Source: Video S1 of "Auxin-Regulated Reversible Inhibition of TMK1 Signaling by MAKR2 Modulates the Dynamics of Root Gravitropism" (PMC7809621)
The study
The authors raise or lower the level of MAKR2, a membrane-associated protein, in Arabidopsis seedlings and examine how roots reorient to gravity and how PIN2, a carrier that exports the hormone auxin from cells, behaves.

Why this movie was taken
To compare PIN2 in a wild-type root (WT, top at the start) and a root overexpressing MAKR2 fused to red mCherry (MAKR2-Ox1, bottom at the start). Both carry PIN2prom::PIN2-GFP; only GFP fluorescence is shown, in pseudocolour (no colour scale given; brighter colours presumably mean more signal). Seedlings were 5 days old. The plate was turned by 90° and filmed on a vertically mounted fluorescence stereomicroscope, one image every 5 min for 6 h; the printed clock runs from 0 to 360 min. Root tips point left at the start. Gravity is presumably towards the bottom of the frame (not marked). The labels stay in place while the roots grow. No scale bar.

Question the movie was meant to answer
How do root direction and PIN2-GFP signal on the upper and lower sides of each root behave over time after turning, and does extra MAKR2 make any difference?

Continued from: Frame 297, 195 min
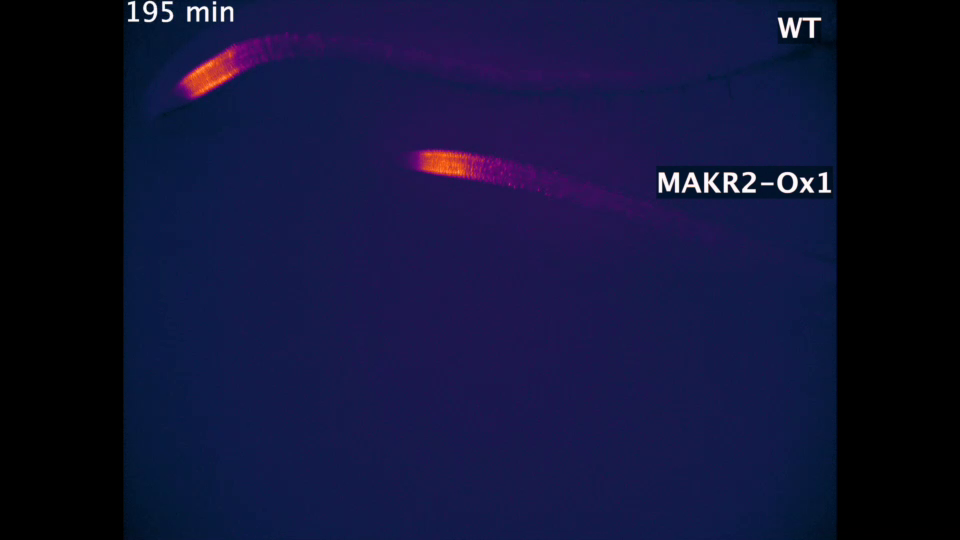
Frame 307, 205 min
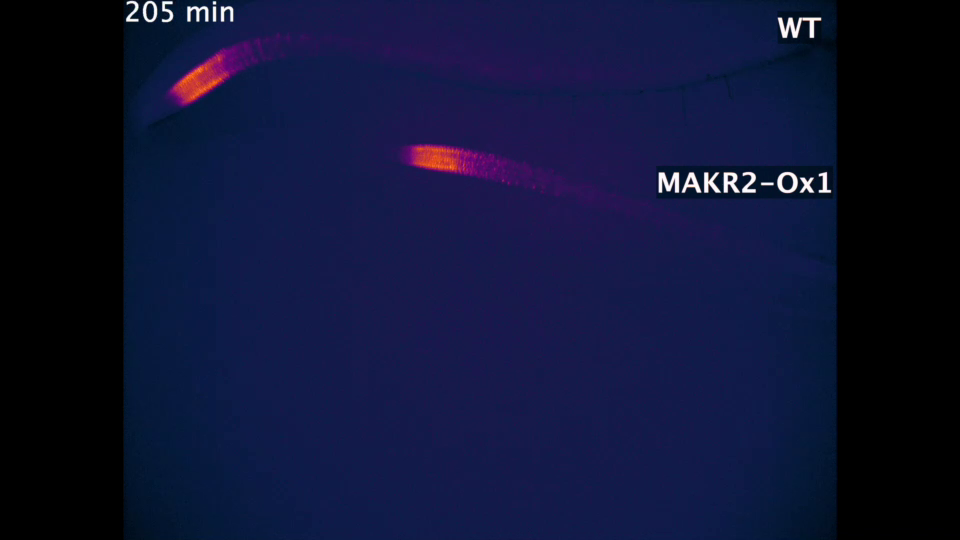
The wild-type root is still curving downward: its tip now drops almost as far as it moves forward, and the meristem steepens by perhaps a few degrees in ten minutes. The shoulder behind it stays high, so the bend still lies where cells enter elongation, probably because auxin keeps restraining the lower cells there more than the upper ones.

MAKR2-Ox1 again advances about four-fifths as far. Its tip climbs, and both the meristem and the root behind it tilt up slightly together; the bend between them changes by a degree at most, which ten minutes cannot resolve. The trace of bending suspected at 195 min is therefore neither confirmed nor lost. Extra MAKR2 is associated here with a missing or delayed turn, more than with a lack of elongation.

PIN2-GFP still lines both flanks of both meristems. In the wild type the two flanks are now about equally bright, so the earlier lower bias has been lost while bending goes on. In MAKR2-Ox1 the lower flank stays about a tenth brighter.

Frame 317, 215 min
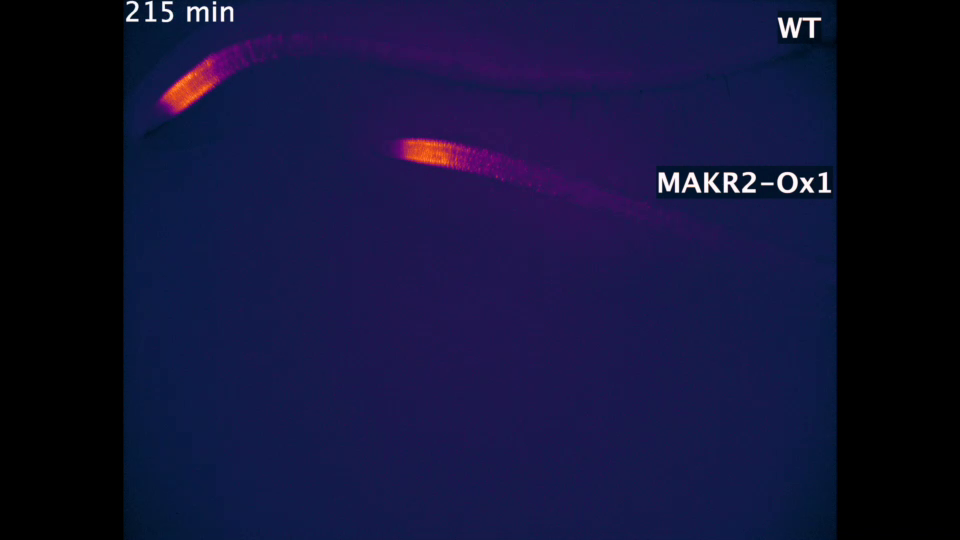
The wild-type root keeps turning downward. Its tip now drops about as far as it advances, and the meristem steepens by a few more degrees. The crest of the arch behind it barely moves while the stretch between crest and meristem lengthens, so the oldest part of the bend is probably becoming fixed as cells there finish elongating. New curvature would then be added closer to the tip, by upper cells still outgrowing auxin-restrained lower ones.

MAKR2-Ox1 advances a little over four-fifths as far, and its tip climbs. Its meristem tilts up by about a degree while the root behind it tilts up by slightly more, so the downward bend between them has grown by roughly three degrees since 165 min. This is a first sign of weak differential growth, hidden because the whole young region is pointing further up. Slow growth is a weak explanation for the missing turn; extra MAKR2 may instead be limiting the difference between flanks.

PIN2-GFP looks slightly brighter in both roots, but so does the background haze, so this is not PIN2 accumulation. Wild-type flanks are about equally bright, and MAKR2-Ox1 keeps a modestly brighter lower flank.

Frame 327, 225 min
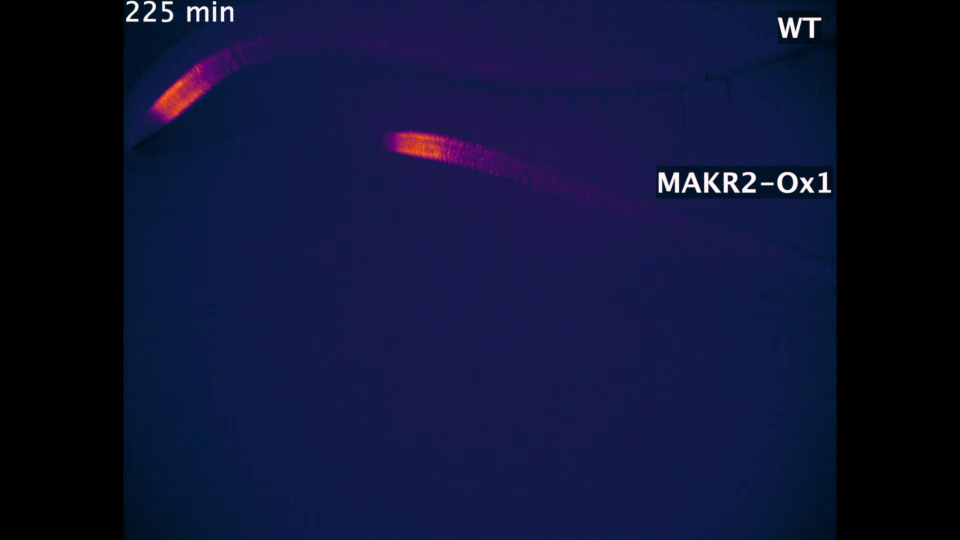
The wild-type root is still bending downward. Its tip drops about as far as it advances, and its meristem steepens by perhaps a couple of degrees in ten minutes. The older arch stays nearly in place while the stretch leading into the meristem lengthens, which again suggests that curvature is added near the tip by upper cells outgrowing auxin-restrained lower ones.

MAKR2-Ox1 advances about four-fifths as far, and its tip climbs. It rises more steeply than its own meristem points, because the region behind slopes up by a couple of degrees more while the meristem tilts up by only about one. The bend between them therefore keeps growing slowly, as at 215 min. That fits the start of an arch like the one seen early in wild type, although the meristem itself does not turn down and passive lifting of the region behind may contribute.

PIN2-GFP dims in both roots along with the background, so this is no evidence of PIN2 loss. In the wild type the balance has tipped slightly, with the upper flank now a little brighter than the lower, while MAKR2-Ox1 keeps the reverse.

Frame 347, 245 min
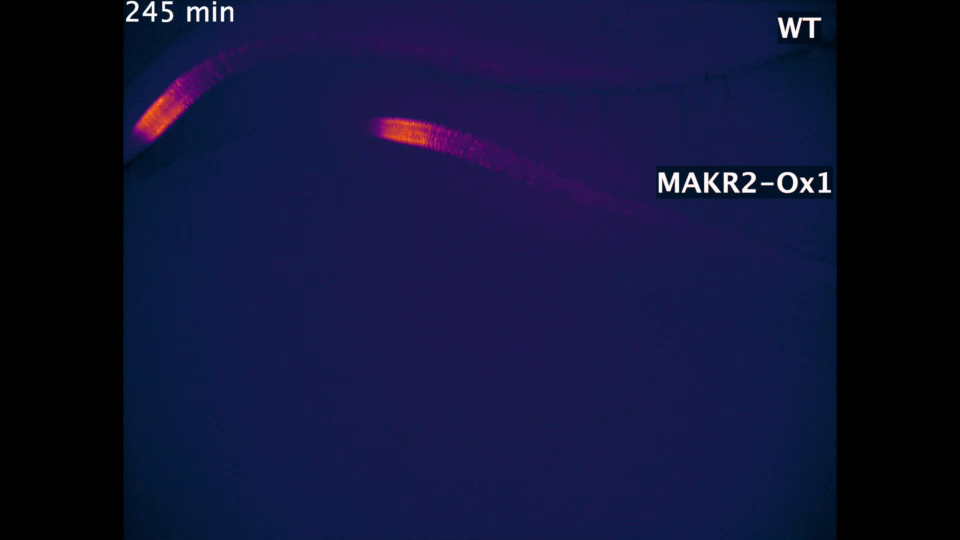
The wild-type root is still bending downward, perhaps slightly more slowly: over 20 minutes its meristem steepens by about five degrees while the tip drops somewhat more than it advances. The older arch keeps its shape, lifting a little at most, as the stretch between it and the meristem lengthens, so upper cells near the tip are probably still outgrowing lower ones. From other work, the auxin difference weakens as a root nears the vertical, which could explain any slowing.

MAKR2-Ox1 elongates nearly four-fifths as far, yet its tip climbs more steeply than its meristem points. The elongating region behind now slopes up by about 21°, but the meristem by only about 10°, and that bend has roughly doubled since 165 min. A weak downward curvature is therefore building behind the meristem, probably from upper cells outgrowing lower ones, while the steepening further back keeps the tip from turning down. Whether that steepening is growth or passive lifting is unclear.

PIN2-GFP still lines both flanks of both meristems. The wild-type upper flank is now slightly brighter than the lower, so its bend continues without upper-side PIN2 loss. MAKR2-Ox1 keeps a lower flank about a tenth brighter.

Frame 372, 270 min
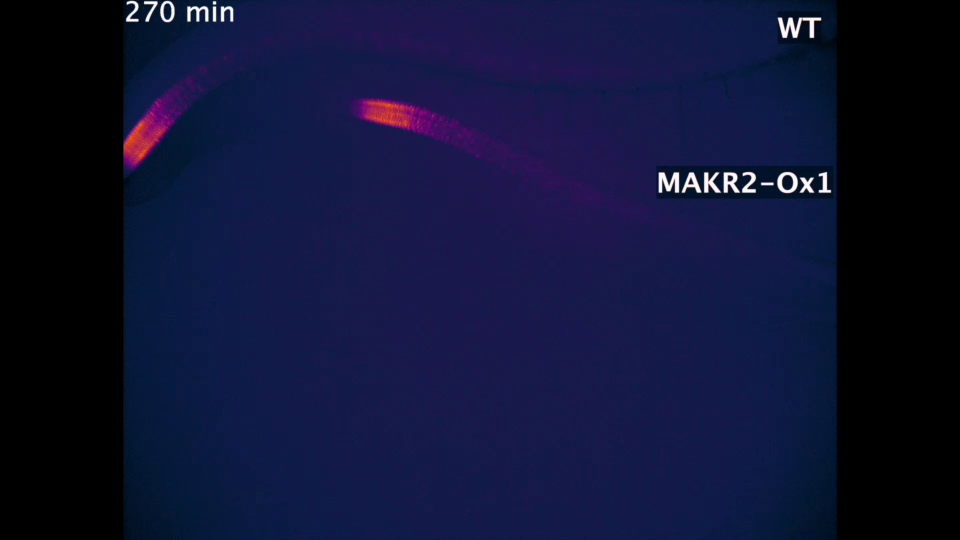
The wild-type root is still bending: its meristem moves forward and down and steepens by about five degrees over 25 minutes, so the slowing seen at 245 min has not become a stop. Upper cells near the tip are probably still outgrowing auxin-restrained lower ones. The extreme tip has grown out of view, so its direction must be judged from the meristem.

MAKR2-Ox1 keeps elongating, but its tip climbs steeply and its meristem still does not turn down. The root behind the meristem slopes up a few degrees more, while the oldest visible part stays nearly in place. The whole root is therefore not shifting; the younger part is either pivoting or curving. The bend behind the meristem is a degree or two stronger again, continuing the slow trend seen since about 215 min, which favours a weak late response partly hidden by the lifting.

PIN2-GFP dims in both roots, only partly with the background. In the wild type the visible flanks stay labelled, the upper slightly brighter. In MAKR2-Ox1 the lower flank remains slightly brighter, by somewhat less than at 245 min.

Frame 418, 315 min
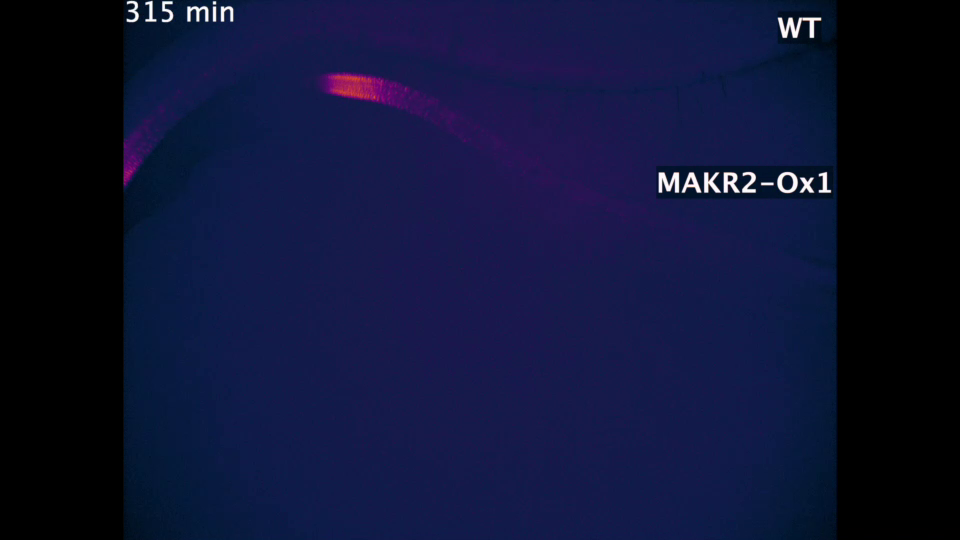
The MAKR2-Ox1 root is now bending more strongly, in what looks like a late, weak gravity response. Its tip still climbs, but the bend behind its meristem sharpens from about 13° to 20°: the elongating region slopes up more steeply, while the meristem flattens by about three degrees instead of tilting up with it, its first turn in the downward sense. Upper cells entering elongation are therefore probably outgrowing lower ones, as the wild-type arch suggested around 105–130 min. The older root stays nearly in place, so simple lifting of the whole root does not explain the bend, though passive flexing might contribute.

The wild-type root keeps elongating along its downward course and carries its meristem out of view. Its fading PIN2-GFP reflects that exit, not PIN2 loss, and further turning can no longer be judged. The older arch broadly holds its shape, as expected of cells that have finished elongating.

PIN2-GFP still marks both flanks of the MAKR2-Ox1 meristem. The slight lower bias of the previous hour has nearly gone, so this root too bends while its PIN2 flanks even out.

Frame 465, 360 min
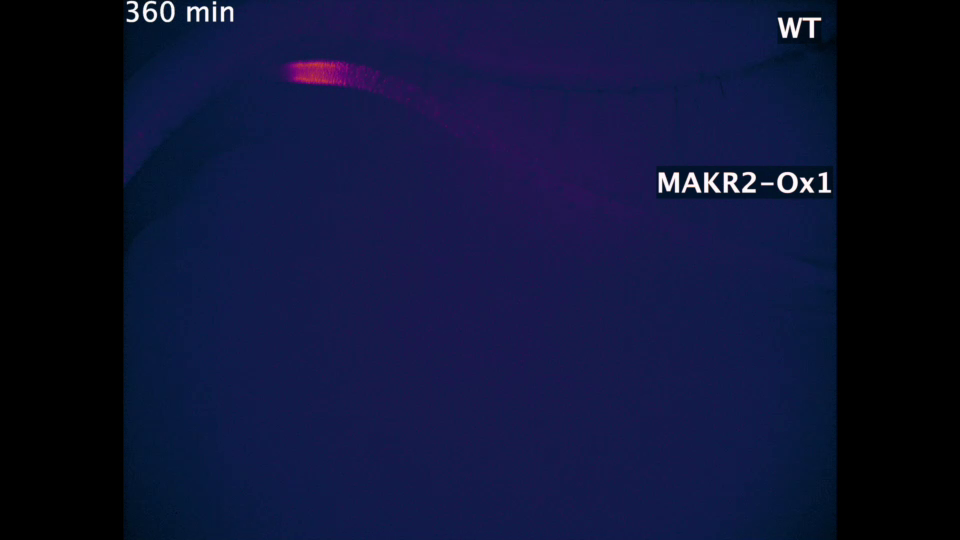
The MAKR2-Ox1 root continues to bend. Its meristem flattens by six or seven degrees to nearly horizontal, and its tip climbs more slowly in the second half of the interval while still advancing. The older root stays nearly in place and the region behind the meristem still slopes up, so the meristem is not simply sinking with it. Upper cells entering elongation are probably outgrowing lower ones, but the tip has not turned below horizontal. The fastest flattening, after about 340 min, comes as this root closes on the underside of the wild-type root, so contact may be helping to deflect it.

PIN2-GFP in MAKR2-Ox1 keeps dimming although the background does not, which could be bleaching, focus or real loss; its two flanks are about equally bright. The wild-type arch broadly keeps its shape, while its last PIN2-rich tissue leaves view.

Over six hours, the wild-type bend grew from roughly 105 min, whereas the MAKR2-Ox1 bend grew only from about 180–215 min and turned the meristem downward only after about 275 min. This favours a delayed, weaker response over none, with neither root showing clear upper-side PIN2 loss. One root per genotype and unequal starting angles limit that conclusion.

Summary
Each root senses gravity at its tip and bends where cells enter elongation. From other work, PIN2 carries extra auxin along the lower flank, where it slows growth. The wild-type meristem first lost dip, from about 12° to 4° by 70–100 min, while its older part sank. It then turned: the bend may have begun by 105 min and is secure by 130 min, reaching roughly 40° below horizontal at 215 min and 50° at 265 min, before leaving view. Its older arch broadly kept its shape, so newer curvature was probably added nearer the tip.

MAKR2-Ox1 elongated at about 60–70% of the wild-type rate at first and about 80% after 105 min. Its meristem tilted slowly upward, to about 11° at 270 min. Even so, a downward bend behind the meristem grew from about 180–215 min, and the meristem flattened from about 275 min to nearly horizontal at 360 min.

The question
For direction the contrast is clear: at 215 min wild type points steeply down while MAKR2-Ox1 points slightly up. Extra MAKR2 is associated with a delayed, weaker turn. With one root per genotype, different starting angles and slower growth, cause is unproven. In the paper's companion movie another wild-type root turned within the first hour, so onset varies, and a root with reduced MAKR2 turned faster than its neighbour, which fits MAKR2 restraining the turn.

For PIN2 the movie shows small, transient differences. The wild-type lower flank went from slightly dimmer than the upper to about 15% brighter by 90–105 min, evened out near 200 min and was slightly dimmer by 225–265 min. MAKR2-Ox1 reached a lower bias of about 10% only around 180–250 min, then evened out. Percentages are of display brightness. The later bias fits a delay, but shedding of an outer cell from the upper side exaggerates it, and slow axial turning could mimic either. MAKR2-Ox1 also dimmed markedly while the background stayed steady; bleaching, focus and real loss cannot be separated.

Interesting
1. In both roots the lower PIN2 bias rose before clear downward turning and faded while bending continued. A transient gradient at 90–150 min, lost before bending ends, is known from other work, whose simulations suggest it is not required for bending (PMC6892858). In the companion movie a wild-type root began bending before its lower bias appeared, so the order here is not a rule. I am fairly sure of the brightness change, less of its meaning. Confocal measurement of membrane PIN2 with an auxin reporter in many roots would test it.

2. MAKR2-Ox1 became S-shaped: its elongating region steepened to nearly 30° upward while its meristem flattened. The downward curve began well before the roots came close, so contact cannot have started it, but the final flattening came as the tip reached the underside of the wild-type root and could be partly deflection. The upward curve could be passive flexing, surface friction or growth differences of opposite sign. Tracking cell lengths on both flanks in isolated roots would separate these.

3. Small bulges on the older wild-type root at about 130 min lengthen into fine projections by 215–270 min while their spacing hardly changes. They are very probably root hairs, marking cells that have finished elongating, which would fix old bends. Brightfield imaging with cell-length tracking would confirm it.

